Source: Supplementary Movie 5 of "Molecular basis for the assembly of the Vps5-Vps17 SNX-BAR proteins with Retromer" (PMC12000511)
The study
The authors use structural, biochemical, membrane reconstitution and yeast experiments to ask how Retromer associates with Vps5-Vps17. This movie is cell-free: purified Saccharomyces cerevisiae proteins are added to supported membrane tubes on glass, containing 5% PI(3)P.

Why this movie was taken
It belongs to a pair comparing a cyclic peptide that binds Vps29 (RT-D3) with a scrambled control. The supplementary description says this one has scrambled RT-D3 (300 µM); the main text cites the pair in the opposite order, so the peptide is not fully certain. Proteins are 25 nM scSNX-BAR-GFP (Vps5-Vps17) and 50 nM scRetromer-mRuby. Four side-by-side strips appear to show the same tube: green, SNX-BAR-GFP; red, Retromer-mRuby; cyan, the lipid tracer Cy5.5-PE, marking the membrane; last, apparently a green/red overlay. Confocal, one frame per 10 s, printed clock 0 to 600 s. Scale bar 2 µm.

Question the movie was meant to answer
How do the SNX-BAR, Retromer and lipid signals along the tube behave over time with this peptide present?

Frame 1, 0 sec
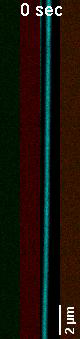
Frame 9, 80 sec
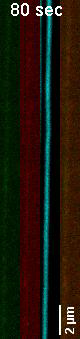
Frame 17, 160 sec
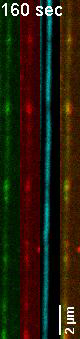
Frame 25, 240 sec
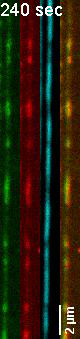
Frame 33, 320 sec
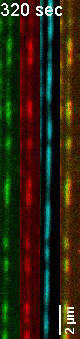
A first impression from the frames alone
The longest coat may form by fusion of two close nuclei, not by spreading of one. Seen: at 150 s this site is one compact focus. At 160-180 s SNX-BAR shows two lobes a little under 1 µm apart, and Retromer shows a matching second lobe at 170-180 s. By 220-240 s the stretch between them is filled and looks like one coat. My notes read the lengthening from about 1.1 to 1.7 µm as subunits adding at the edges. The two-lobe stage suggests instead that a second nucleus formed just beyond the first and the gap filled, as later seen openly in the merging pair. If so, apparent edge growth in this assay partly reflects satellite nucleation and gap filling, and edge growth rates would be overestimated. The lobes are close to resolution and noise level, so this is a moderate-confidence reading.

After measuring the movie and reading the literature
Longest coat briefly shows two nearby spots
In one of about ten protein coats on a membrane tube, a second faint spot appeared about 0.8 micrometres from the first for two frames before the gap filled; joining of two seeds is plausible, but not proved, and does not explain most of the coat's later lengthening.

One coat of about ten on this tube is at issue, in two frames. Could it have grown from two seeds? The decisive tests, faster imaging or super-resolution, are not available. Of the tests that could be run, lipid did not confirm a gap and specificity was mixed.

What is seen: at 160 and 170 s both protein channels fit a second peak 0.73-1.0 µm below the first. For the two-frame mean, bare-tube noise on a one-peaked profile gives p=0.008 for SNX-BAR and 0 of 120 for Retromer. Harsher noise from the bright coat leaves Retromer (0 of 60) but not SNX-BAR (p=0.43), and lipid is not significant (p=0.13). By 180 s SNX-BAR has only a shoulder. Wobble is too small to matter.

The statistics are not unique to this site. The same test rejects one peak in some windows at three other young sites and in three of six coats in Movie 7, probably because dim neighbouring signal lies in the window. One of five other young coats shows shared dips as large or larger (site 264). The lower edge jumps 0.55-0.6 µm at low thresholds, but only 3 px at higher ones. Lipid narrows gradually. A patchy single coat therefore remains a serious rival, helped by a shoulder already visible at 140 s.

Still, close foci do occur here: the pair at rows 43/60 is plain, and site 309 has a dim neighbour about 12 px away. The pair's gap kept an 18-41% dip at 270-390 s, much slower filling than the 10-20 s needed at the target.

The broader inference is weak. The quoted rise from 1.1 to 1.7 µm comes after the gap has filled, and both ends contribute. In Movie 7, none of six coats shows an edge step above 3 px, though averaging softens steps and the proteins and concentrations differ. A random neighbour within 0.85 µm is expected about half the time (inference), so nothing shows that the first focus induced the second.

Fig. 6B apparently plots this tube flipped; Supplementary Fig. 13 is too coarse to test the point. The authors describe zones extended "essentially in parallel" and give no edge rate in the passages found. The founding 2023 assay paper could not be opened.

I judge joining of two foci about 50% likely in this one coat; its cause and its effect on growth rates are untested.

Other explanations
1. One patchy growing coat with fluctuating density (about 33%). For: shoulder near 196-197 already at 140 s in both proteins, mostly gone at 150 s, back at 160 s; gradual lipid widening and gradual edge at thresholds of 0.45 and above. Against: Retromer minimum at f17-18.
2. Noise and choice of site (about 13%). For: two frames; other sites also reject one peak; young site 264 has larger shared dips. Against: agreement of two channels and two frames; Retromer 0/60 under harsher noise.
3. A small mobile cluster docking onto the first coat (about 4%). For: faint precursors beside two Movie 7 coats. Against: second peak stays at 197-200.
4. Wobble or drift: excluded as the source of the lobes.

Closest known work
Nearest opened: PMC12000511, the source, plots apparently this tube and describes segments that extend; no two-focus stage discussed. PMC13043683 (opened), same lab and assay, says speed of coat growth can be measured; no joining or secondary nucleation in the passages found by keyword. Left as new: only the brief two-peak stage of one coat. Gopaldass et al. 2023 EMBO J, the founding assay paper, could not be opened and may describe this. PMC10646564 was an unrelated wrong guess. Searches gave no direct match. Several nuclei growing and joining is ordinary for polymers on a linear template (established knowledge).

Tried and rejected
Wobble and drift as cause. Fixed row pattern: the gap is gone after f19. Lipid as independent confirmation: not significant. Low p in the one-peak test as proof of two nuclei: rejected after the same test failed one peak at other sites and in Movie 7. The lower-edge step as strong evidence: downgraded because it depends on threshold. My earlier statement that the 1.1 to 1.7 µm rise was mostly the upper edge is narrowed to both edges. First noise test returned nothing and was rerun. The overall evidence was also not corrected for choosing this site.

